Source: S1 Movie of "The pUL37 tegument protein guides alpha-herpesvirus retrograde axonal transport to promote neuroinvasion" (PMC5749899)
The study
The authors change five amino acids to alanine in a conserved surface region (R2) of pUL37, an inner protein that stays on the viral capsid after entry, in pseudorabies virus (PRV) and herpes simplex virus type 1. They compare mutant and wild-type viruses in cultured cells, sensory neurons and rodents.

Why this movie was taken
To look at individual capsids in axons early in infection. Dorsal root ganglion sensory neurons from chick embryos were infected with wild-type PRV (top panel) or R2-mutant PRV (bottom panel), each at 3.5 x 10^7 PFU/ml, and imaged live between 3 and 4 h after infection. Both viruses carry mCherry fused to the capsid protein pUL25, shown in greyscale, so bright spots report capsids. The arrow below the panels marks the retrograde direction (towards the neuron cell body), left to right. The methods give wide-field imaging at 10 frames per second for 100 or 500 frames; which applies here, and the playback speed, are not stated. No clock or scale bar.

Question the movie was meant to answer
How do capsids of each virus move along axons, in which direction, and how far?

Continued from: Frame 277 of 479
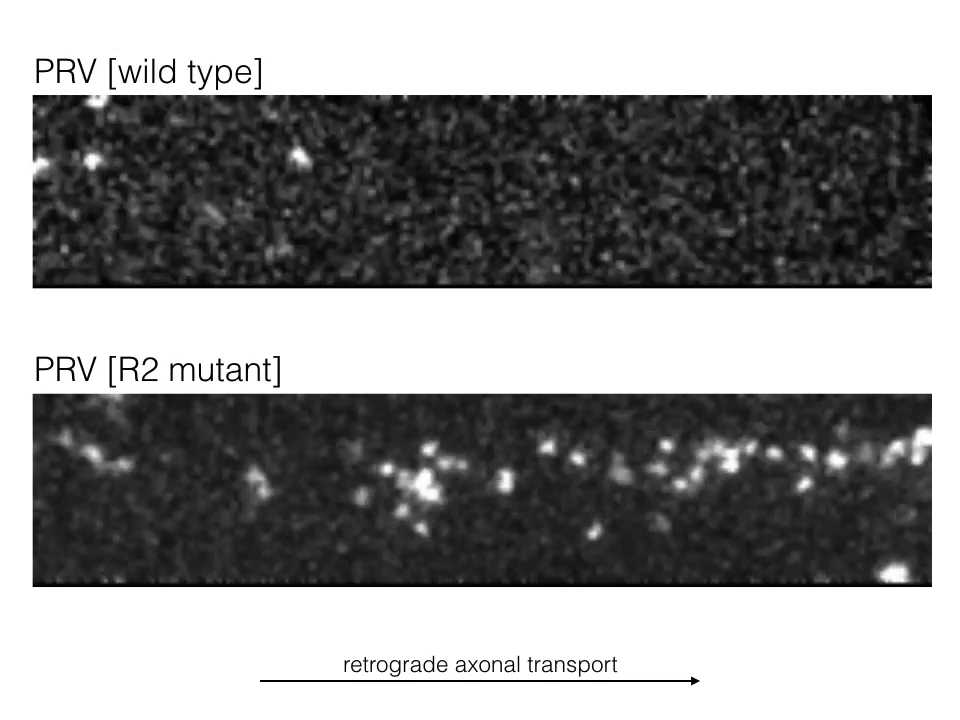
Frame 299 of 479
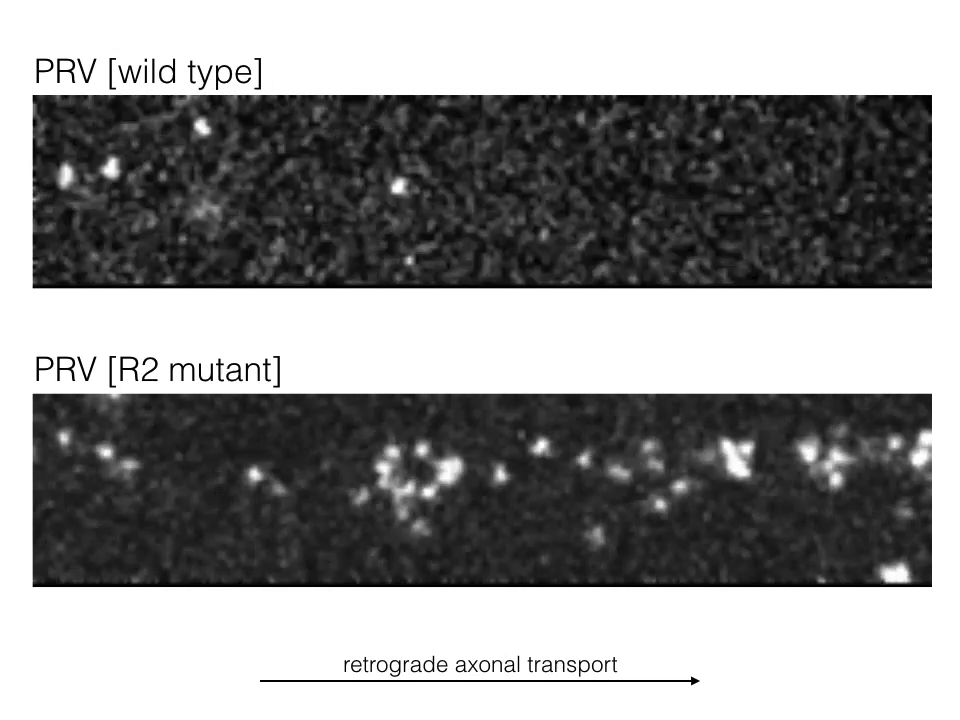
Four bright wild-type capsids are now in view. Two make sustained retrograde runs: the leader and a newcomer from the side margin each gain about a ninth of the segment, slowing briefly early on without reversing. Two near the distal edge barely progress, inching toward the soma almost in step. Shared movement of the axon or of a common attachment could carry that pair, but the faint stationary particle between them and the leader argues against whole-field drift. Wild-type transport thus includes near-stalled states, so pausing alone cannot define the R2 defect.

Mutant capsids again rearrange with little net transport. One of two capsids that had met just ahead of the central group runs back away from the soma by about an eighteenth of the segment and rejoins that group, undoing an earlier somaward exit. A distal capsid slips backward, then recovers somaward by about a thirty-fifth. Beside the parked isolated capsid, its companion moves ahead by about a fiftieth and stops. The central group opens into a ring as the chain nearer the soma gathers back into a bright cluster. This reclustering supports reversible encounters and probably short-lived motor bias, though it could also mark a shared obstacle.

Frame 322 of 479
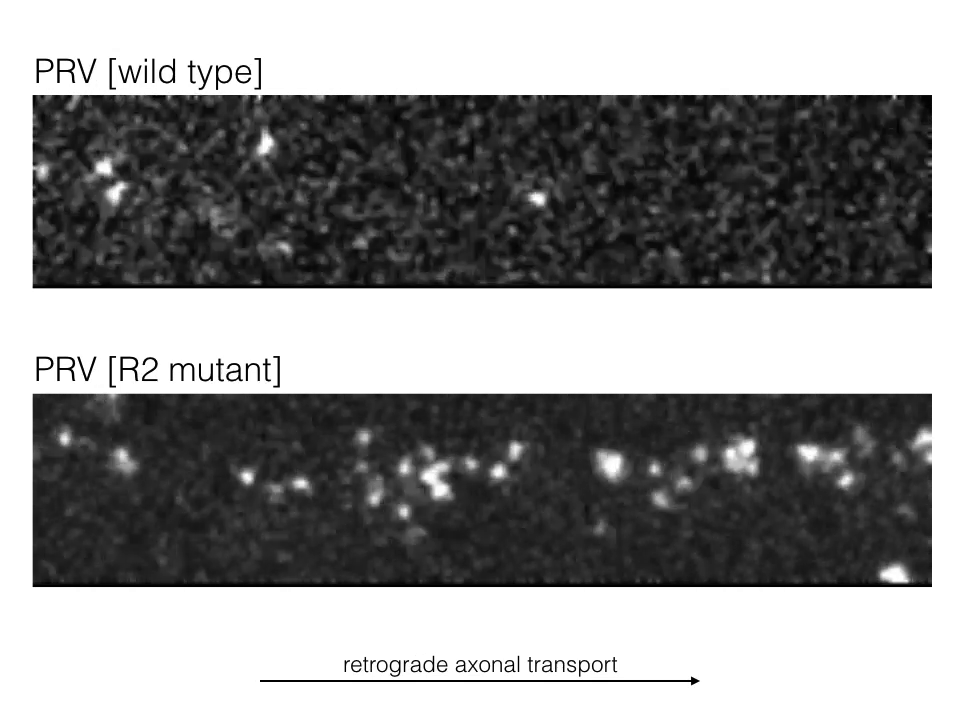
Wild-type capsids sustain retrograde transport independently. The leader gains about a seventh of the segment and the one behind it about a fourteenth, both without a clear stop or reversal. In the near-stalled distal pair, the trailing capsid advances about an eighteenth and passes its partner, which slips back slightly. That argues against the common attachment or axon movement suggested earlier; each capsid probably has its own motor state. Another particle appears at the distal edge.

One mutant capsid emerges from the central group and travels steadily away from the soma for at least an eighteenth of the segment, approaching the parked isolated capsid. A run this regular fits active kinesin rather than jiggling or recoil. Closer to the soma, another capsid rests, then moves backward by about a thirty-fifth while its neighbour holds. The central ring breaks apart as neighbouring capsids gather into a new bright spot farther somaward. Mutant capsids thus remain mobile, but probably cannot keep kinesin-driven movement subordinate to dynein; local tethers may still explain some rests.

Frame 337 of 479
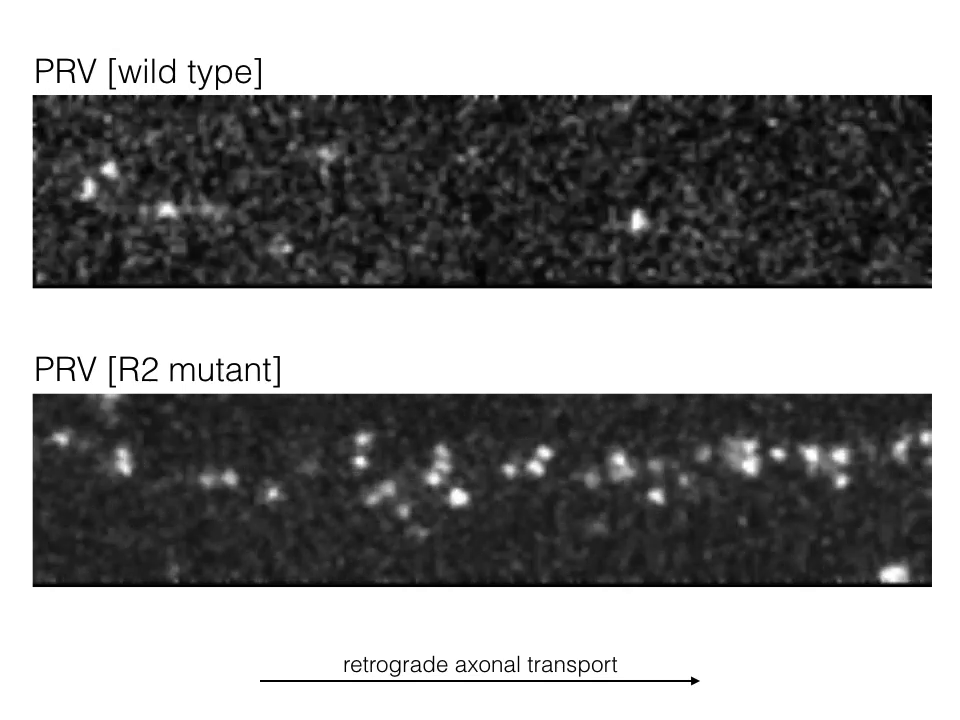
Wild-type capsids at the distal edge now leave their near-stalled state one at a time, each toward the soma. One capsid of the original pair gains about a seventeenth of the segment, slowing as it goes, while its partner holds. The particle that had just appeared behind them hesitates, then runs about a twentieth to reach that partner. The leader gains about a ninth at steady pace and the next about a fifteenth before dimming. Stalls are therefore released individually, again in the dynein direction.

Mutant capsids still take both directions. The earlier backward runner covers about another tenth of the segment and apparently passes the isolated capsid; their spots merge briefly, but its unchanged pace on either side supports one continuous kinesin-like run. A faint capsid leaves the central group the same way, by about a seventeenth, and stops. Yet a pair just proximal to the centre moves somaward by about a thirtieth with a third capsid following, and the bright cluster ahead splits up. Dynein-directed transport thus coexists with sustained kinesin-like runs only a short distance away, favouring poor bias over motor loss; tethering could still explain the stops.

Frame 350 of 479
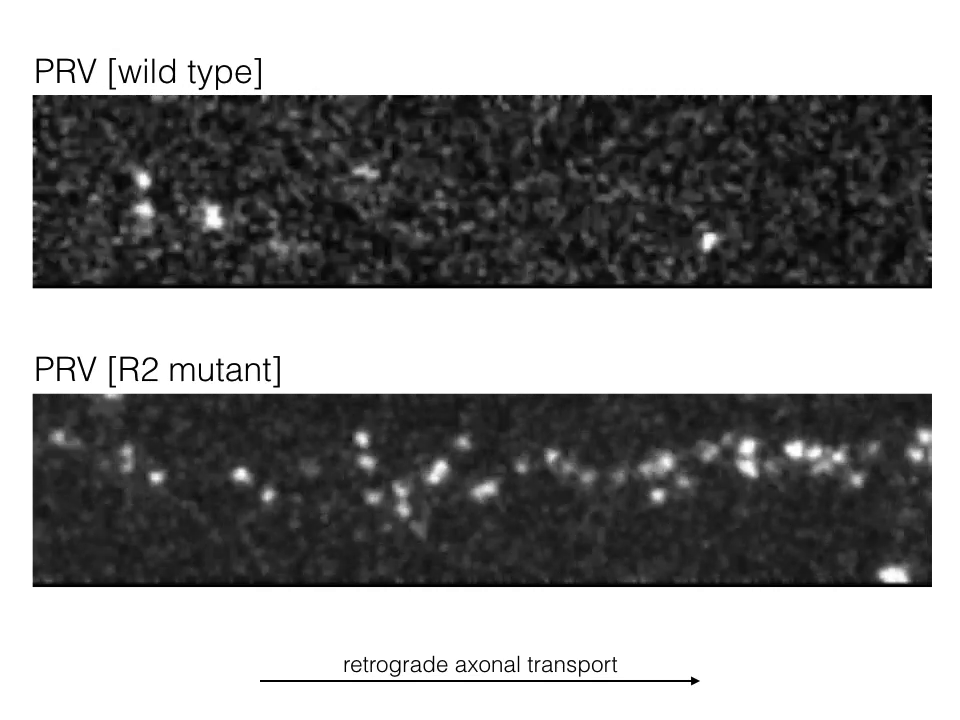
All the bright wild-type capsids now move toward the soma, including the remaining member of the stalled distal pair. The pair creeps at first, then speeds up at about the same time; the trailing capsid gains a sixteenth of the segment and draws level with its partner, which gains a twenty-fifth. The three ahead advance steadily by a twenty-fourth to a thirteenth. These unequal gains, and a faint particle that stays put among them, argue against axon drift and fit capsids driven individually by dynein. The pair's shared timing does soften my claim that stalls are always released one by one.

A mutant capsid, probably the one that had just passed the isolated capsid, keeps running away from the soma for another nineteenth, then stops. Meanwhile its neighbour rests, then steps slightly somaward. Two capsids in the central group also advance somaward by a fortieth to a thirtieth, and one nearer the soma by about a twentieth. Continuing that backward run past a neighbour is hard to explain by tethering and suggests productive kinesin, so R2 probably helps keep that motor subordinate, while dynein clearly remains usable.

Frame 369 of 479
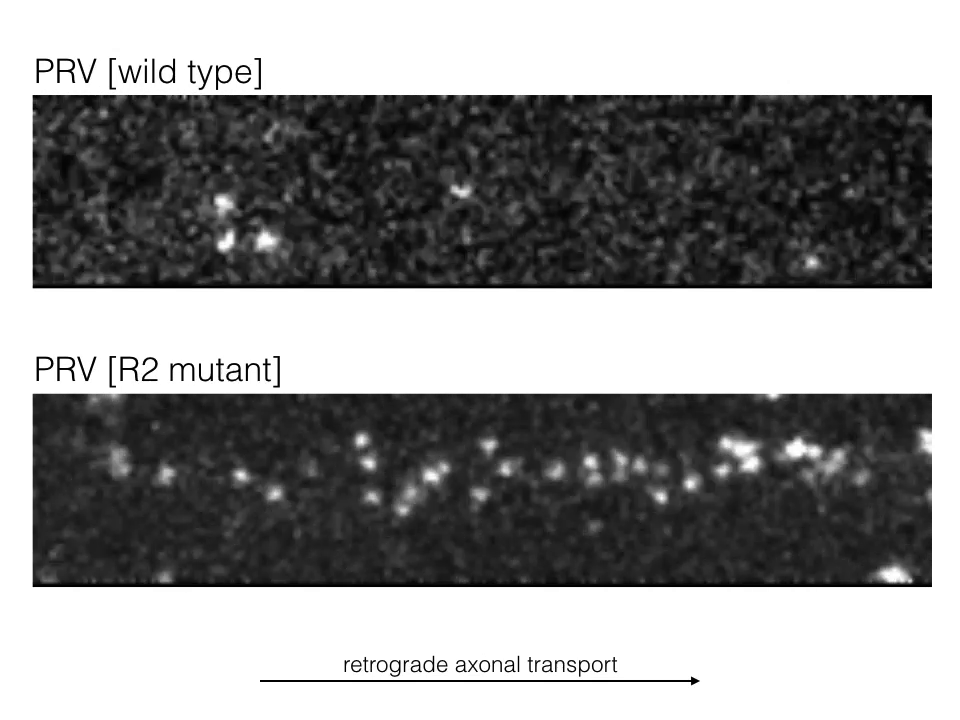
All five bright wild-type capsids make retrograde runs without a visible reversal, including the two that had been nearly stalled. The pair now runs almost level, each capsid gaining about an eleventh of the segment. The capsid just ahead draws clear of a faint stationary particle, slows mid-interval, then accelerates, gaining only about a seventeenth. The two front capsids gain about a ninth each. Unequal progress past a stationary particle again argues against drift, and a long stall evidently does not cost a wild-type capsid its dynein-driven competence.

Mutant capsids now show sustained dynein-like transport too. A capsid leaving the central group's doublet runs steadily somaward for about a thirteenth of the segment, a pair just ahead of it moves together by about a twentieth, and another nearer the soma by about a seventeenth before it reaches the bright cluster. By contrast, the most distal capsid moves away from the soma and vanishes at the distal margin, so kinesin-like movement could carry mutant capsids out of the segment, while the isolated capsid stays parked. Dynein therefore still carries several mutant capsids for distances close to the shortest wild-type run, so the defect is not simply brief dynein engagement; crowding makes some identities uncertain.

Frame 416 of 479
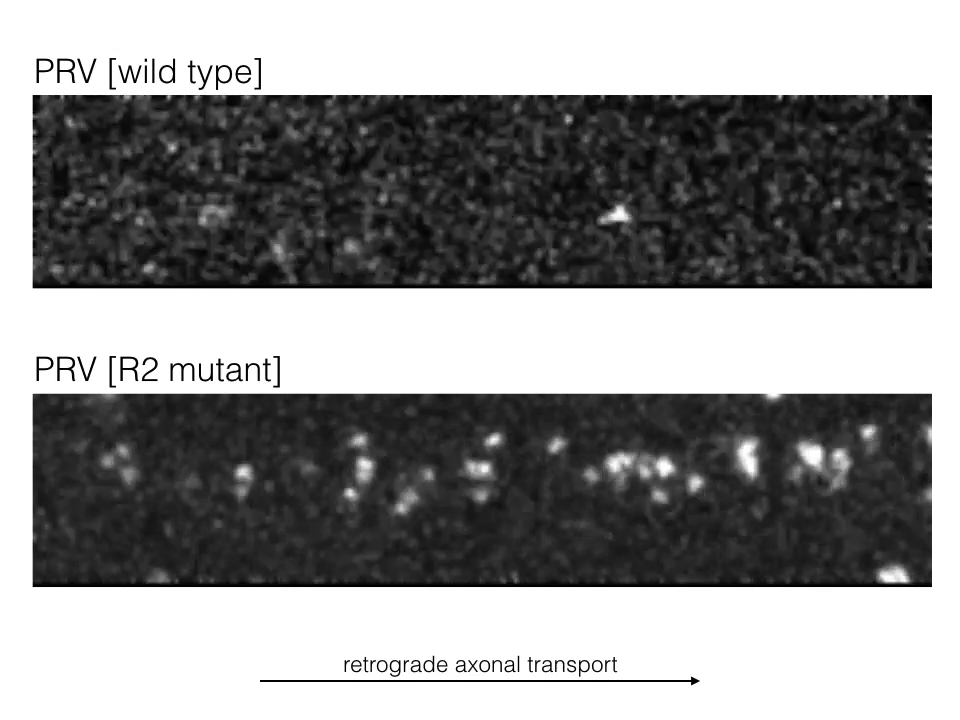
Wild-type capsids empty the segment by running toward the soma. Of the former near-stalled pair, one gains about a seventh and the other about an eighth before reaching the side margin; the capsid just ahead covers about a ninth before vanishing there. The next capsid slows early, then accelerates to gain about a sixth, while the frontmost is lost early, probably leaving the strip or focus. None visibly reverses, so dynein probably remains dominant through changes in speed.

Mutant capsids cover comparable ground without keeping it. One just proximal to the parked isolated capsid dims, advances about a thirtieth of the segment, then turns and runs backward about twice as far, stopping beside it. Farther out, the capsid that had run past the parked one first creeps somaward, then also turns and runs away from the soma by about a twentieth to join the most distal group. Nearer the soma, one leaves the bright cluster away from the soma by about a fifteenth, and another leaves the next group for about a twentieth, then stops. Switches this complete in single capsids argue against simple tethering and fit R2 helping to restrain kinesin after dynein engages, though motor binding is not seen.

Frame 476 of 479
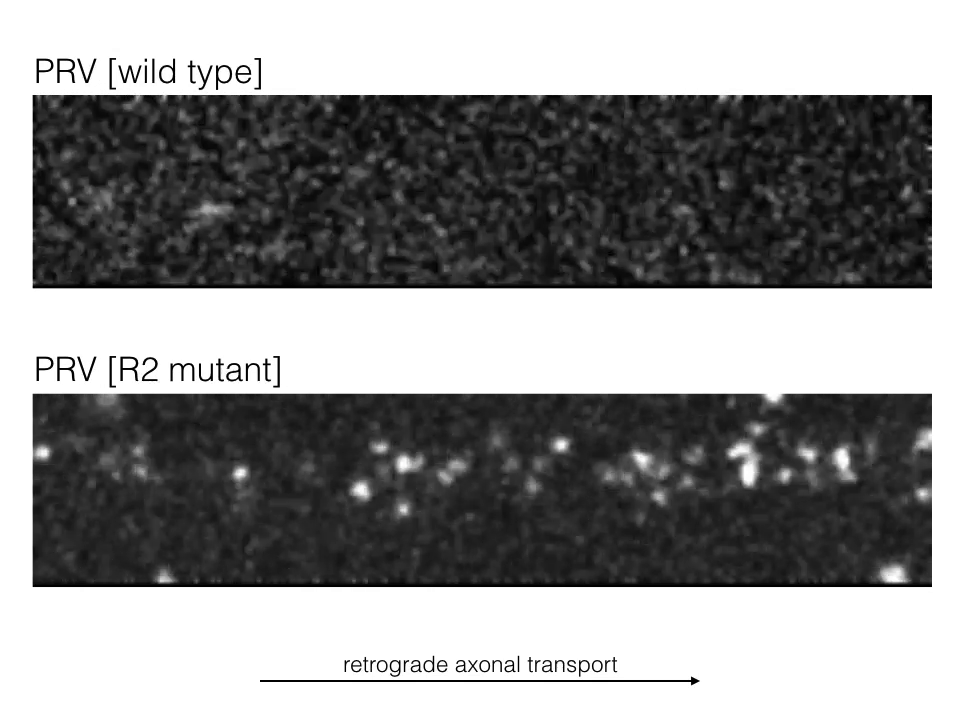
Wild-type transport clears the segment of its last bright capsid: it gains about a fifth of the segment toward the soma, slowing once without visibly reversing, then fades near the side margin. Every sustained wild-type run seen has been retrograde, so dynein probably retains the advantage through pauses. The faint distal particles remain, so some wild-type particles are not transported.

A mutant capsid makes an equally long run the wrong way. From the group nearer the soma it travels steadily away from the soma for nearly a quarter of the segment, passing several capsids, and stops within the central group. If it is the same capsid that had entered that group from farther somaward, it has crossed about a third of the segment. Meanwhile another advances somaward in two stages, resting between, for about a fourteenth, and a capsid enters at the distal margin and barely advances. The isolated capsid never leaves its place.

So long and even a run suggests productive kinesin and is hard to explain by tethering. R2 therefore probably helps sustain dynein's bias over kinesin rather than enabling motor attachment. One axon per virus, unequal capsid loads and uncertain identities in the crowd limit that inference.

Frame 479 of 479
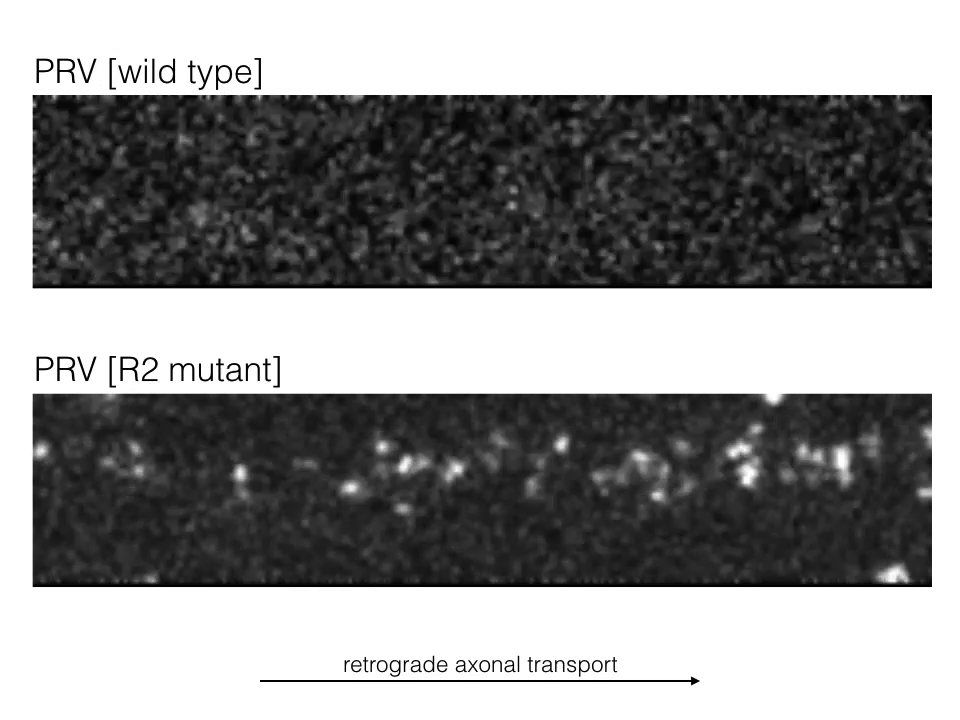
The system barely changes over these last three frames, and the two axons end as they have behaved. The wild-type segment holds no bright capsid, since those seen earlier ran on toward the soma. Its one faint, stationary distal particle is now barely above background, so it says nothing about transport.

The mutant segment stays crowded. The capsid at the distal edge of the central group moves steadily away from the soma by about an eightieth of the segment, while its neighbours and the parked isolated capsid hold their places. That selective shift is not axon drift and fits a brief kinesin-driven step, although so short a move could also be slack on a tether.

Overall, mutant capsids can move both ways but accumulate little net retrograde progress, so R2 probably helps keep dynein dominant. These two axons cannot show how the pUL37 surface does this, or exclude an effect of the heavier mutant load.

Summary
In these sensory axons, pUL25-mCherry marks incoming capsids, which travel on microtubules. In other work, pUL36 binds dynein/dynactin and kinesin-1, and pUL37 regulates kinesin-1 (PMC11323796). No clock is given, so times are frame numbers.

Wild-type capsids arrived one at a time (frames 1-250), ran somaward with pauses (72-99, 160-186) and resumed in the same direction. One stayed faintly visible to about 256, crossing nearly the whole segment. More entered from 237; one covered about seven-tenths of the segment by 350. A near-stalled pair seen at 299 was running by 350-369. By 479 no bright wild-type capsid remained.

Mutant capsids began as a crowded band and stayed so; their centre of mass hardly shifted. They hopped both ways, stalled, exchanged neighbours and formed clusters that came apart. Some ran somaward (28-64, 350-369), but others ran a fifth to a quarter of the segment away from the soma (104-144, 314-344, 428-460). A capsid near the distal end, which had run both ways before, stayed parked from about 175. R2 therefore probably helps keep dynein dominant, though no motor was imaged.

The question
Wild-type capsids move retrogradely in long, persistent runs with occasional pauses; backward movement was limited to slips of about a hundredth of the segment (84-90, 222-237) and one spot seen for three frames (53-55). Mutant capsids move in both directions, mostly by less than a tenth of the segment at a time, with stalls, reversals and little net progress. Retrograde mutant runs reached about an eighth (337-376), or a fifth in slow stages if one early capsid is followed correctly (6-71).

The movie answers direction and relative persistence clearly for these two axons, but the full question only partly. Without a clock or scale there are no speeds or true distances. Only one axon per virus is shown, mutant load is heavier, crowded identities are uncertain, and runs leaving the strip are cut short. In the paper's S3 movie, both viruses were given to the same axon terminals: wild-type capsids run somaward mid-axon while no moving mutant spot is seen, so crowding alone is a weaker explanation.

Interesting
1. Wild-type capsids leave even long stalls toward the soma (222-250, 299-369), and one pair sped up almost together. Dynein may stay loaded during stalls, while a shared obstacle may time their release. Confidence is high for direction, low for cause. Image capsids with labelled microtubules and mitochondria, and inhibit dynein acutely during stalls.

2. The longest steady mutant runs went away from the soma, at about 0.006-0.008 of the segment per frame, roughly twice the rate of the two mutant retrograde runs measured (about 0.003-0.004). This suggests productive kinesin. Confidence is moderate, because spots merge in the crowd and few runs were measured. Deplete or inhibit kinesin-1 and ask whether such runs disappear. Virions inside moving endosomes could look similar; in the paper's S2 movie most axonal capsids lacked gD-GFP, which argues against this, but its labels do not name the pUL37 genotype.

3. Mutant capsids often stop beside others, then separate (250-337, 416). Shared obstacles, crowding or chance encounters could explain this. Confidence is high that clusters are reversible, low for cause. Co-infect one axon with differently labelled wild-type and mutant viruses at matched low dose, and compare stopping sites.

